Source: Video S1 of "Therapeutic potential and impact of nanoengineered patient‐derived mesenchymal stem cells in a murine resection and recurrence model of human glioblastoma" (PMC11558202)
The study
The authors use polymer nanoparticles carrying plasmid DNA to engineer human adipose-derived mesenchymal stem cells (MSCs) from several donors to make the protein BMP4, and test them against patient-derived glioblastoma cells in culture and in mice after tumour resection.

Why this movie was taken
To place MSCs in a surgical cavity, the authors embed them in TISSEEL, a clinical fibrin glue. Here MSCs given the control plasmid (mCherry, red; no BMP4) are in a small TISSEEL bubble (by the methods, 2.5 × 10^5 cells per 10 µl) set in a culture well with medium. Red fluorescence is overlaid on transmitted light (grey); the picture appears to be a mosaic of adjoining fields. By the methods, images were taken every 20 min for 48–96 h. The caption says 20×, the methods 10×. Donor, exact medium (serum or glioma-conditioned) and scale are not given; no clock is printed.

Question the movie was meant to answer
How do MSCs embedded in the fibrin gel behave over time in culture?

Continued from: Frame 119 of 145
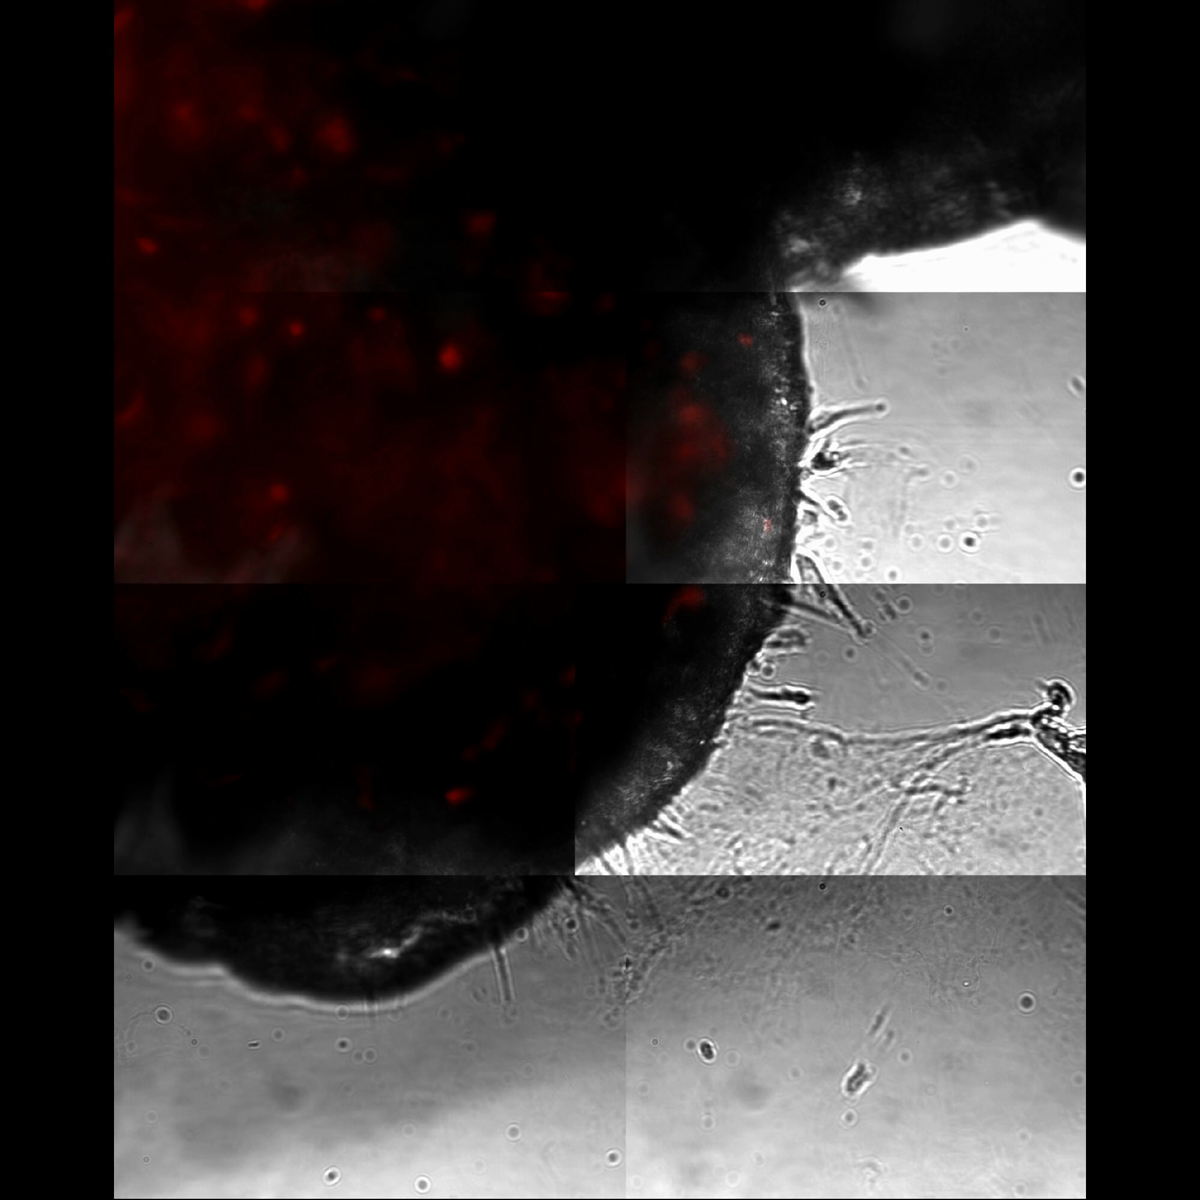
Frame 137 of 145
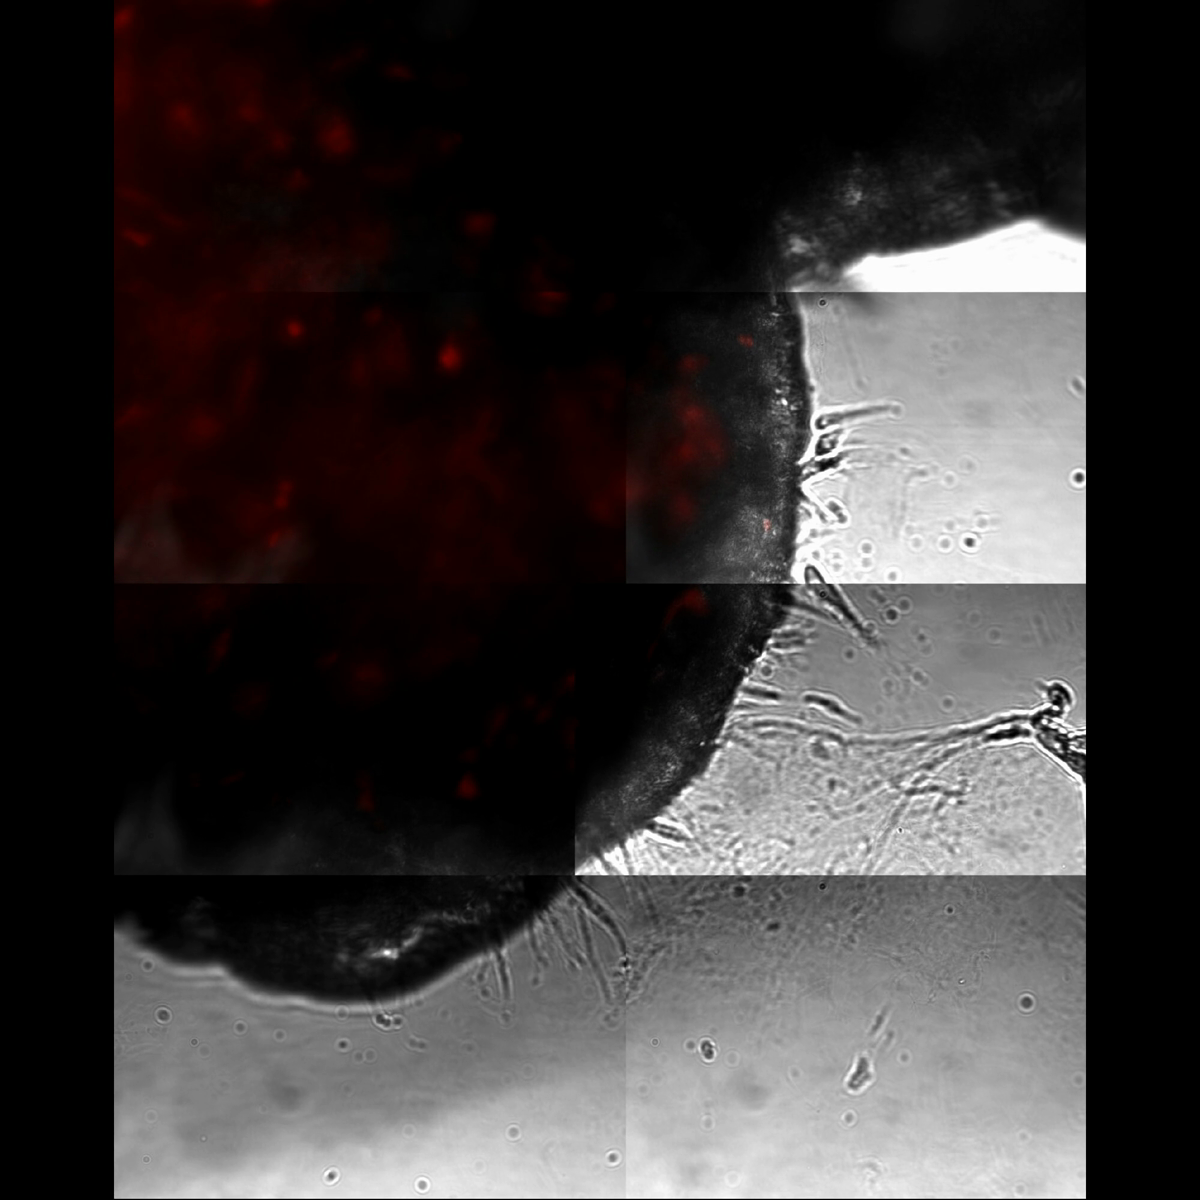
The escaped cell, still stretched to the rim early on, comes apart into two, over what the methods suggest is about 6 h. It first touches the fibrin and extends a second process away from it; then, by about a fifth of the way through, a gap opens between an inner segment attached at the rim and a free outer body. The two have similar projected areas. That could be the end of a division, or an inner segment that is a second cell emerging along the same line or a severed tether. By two-thirds the outer body is a slim spindle angled away from the fibrin, while the inner segment stays at the rim and fades. Contact with the clot was therefore temporary for the outer body.

Deep in the clot, the labelled cell that had rounded up elongates and becomes two compact bodies side by side within about 40 minutes. That favours division of an mCherry-expressing MSC inside the fibrin, although neither body respreads, so death by fragmentation is not excluded.

Other cells follow. Just above the escaped cell, a stout, dark spindle slides outward, its blunt rear almost clear of the rim, and the stout process at the upper end of the flank gathers a rounded rear. At the lower margin, spikes lengthen into a fan of curved processes, and a stalk with rounded bodies appears farther along. The rim shows no general retreat. No labelled cell crosses, and the floor bodies barely change.

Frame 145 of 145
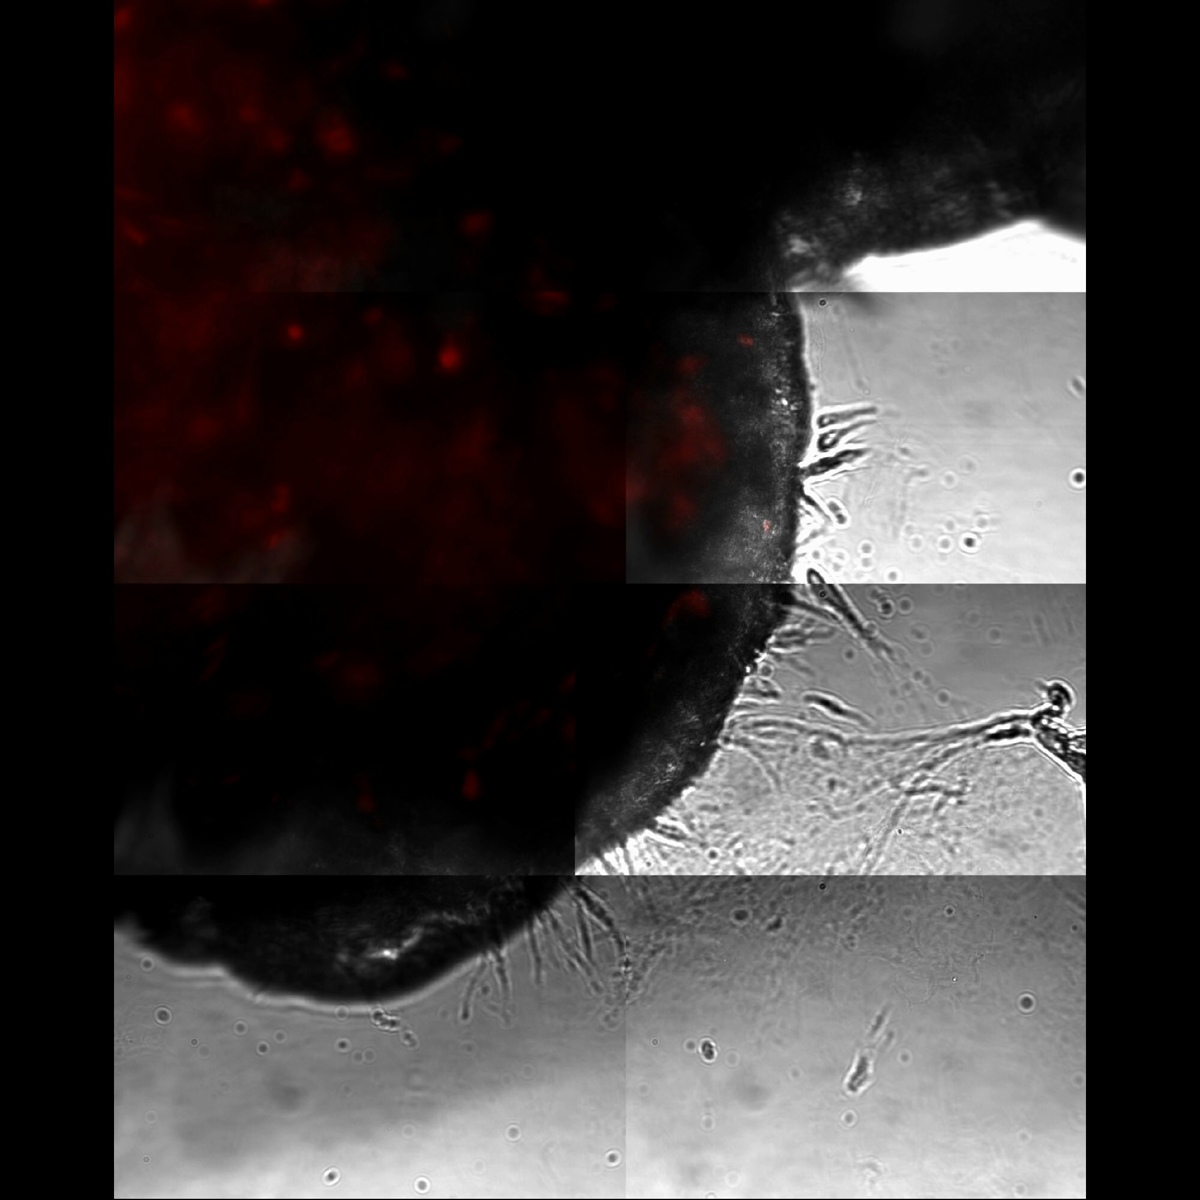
The cells are still leaving the clot when the movie ends, about 48 h in if the 20-minute interval holds. The escaped cell stays free and extends a longer process away from the fibrin, suggesting renewed outward polarity. The second spindle, just above it, also lengthens its leading process, but its rear barely moves and remains beside the rim, probably still anchored. In the main cluster, a dark body stretches outward into a spindle while a long process above it shortens, so protrusion and retraction continue side by side. At the lower margin the fan gains another long, curved process.

On the floor, the tailed cell slims and draws out along its process, again favouring a living cell.

Overall, the clot acts as a slowly leaking reservoir: its rim persists without bulk collapse while cells probably open narrow local paths. None of the emerging cells shows visible mCherry, so the movie supports escape of probable MSCs but does not demonstrate escape of plasmid-expressing ones. Most labelled cells visibly remain inside.

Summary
MSCs in fibrin glue move by gripping fibres and, in other fibrin gels, by advancing through pores or cutting a path with plasmin and metalloproteinases (PMC6164849). Times assume 20 min per frame. For the first hour nearly all mCherry-positive cells stay put; one near the lower rim edges toward it and slows after about 4 h. Fine spikes emerge along one flank within about 2 h and by 9–15 h become long, branched, reversible processes, probably MSC protrusions. One cell body emerges at the rim by about 27 h, is free by 29 h and rounds up by 32 h. It becomes two-lobed, stretches back to the rim by 40 h, then separates at 41 h into a segment at the rim and a free body that points outward by 44 h. A second spindle follows but remains beside the rim at 48 h. The lower margin sprouts a tuft by 14–15 h and has a fan of processes by 45–48 h. Deep in the gel, a labelled spindle rounds up at 37 h and becomes two bodies at 40 h, probably a division. Relative to the floor, the rim does not retreat but creeps outward by about a quarter of a rounded cell's width, so cells probably open narrow local paths. Displayed mCherry across the gel falls by nearly a third, while most labelled cells remain inside.

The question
Partly answered. Frames 6–47 show early outgrowth, frames 83–101 show one cell leaving, and frames 119–145 show a second cell and the lower margin following. The clot therefore behaves as a slowly leaking reservoir: it retains most labelled cells for about 48 h while probable MSCs crawl out. Published work fits slow release: dense fibrin inhibits MSC migration, and TISSEEL exceeds 50 mg/ml fibrinogen, above the gels that best supported it (PMC6164849). Protrusion, retraction and repolarisation show that at least the emerging cells are alive. The movie does not show that plasmid-expressing cells escape, because no emerging cell carries visible mCherry. It also cannot give the fraction escaping, or the overall survival of cells deep in the clot; falling mCherry could mean bleaching, loss of transient expression, focus change or death. It shows one clot without a tumour target, so it says nothing about homing.

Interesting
First, the emerging cells lack visible mCherry. The signal adds to the transmitted light and shows in a labelled cell near the rim, so an equally bright escapee should have been seen. Escapees are therefore unlabelled or fall below the display's cut-off, which also blacks out dim parts of the gel. Dyeing all cells before embedding and viewing the raw mCherry channel would separate these.

Second, escape is regional: the flank sprouts within 2 h, part of the lower margin by 15 h, and the visible upper margin never clearly does. Local cell density, fibrin structure or nearness to the floor could set this. The pattern is clear, but in one clot. Fluorescent fibrinogen, whole-clot cell maps and plasmin or metalloproteinase inhibitors would test it.

Third, cells may divide both inside and outside the clot. The labelled cell rounds up, then becomes two bodies about 2 h 40 min later; the escaped cell rounds, shows a cleft and later parts into two pieces of similar area. I am confident of the shapes but not of mitosis: fragmentation could explain the first, and a second cell joining at the rim or a torn tether the second. A nuclear reporter would decide. If cells do divide, the clot would add cells as well as release them.

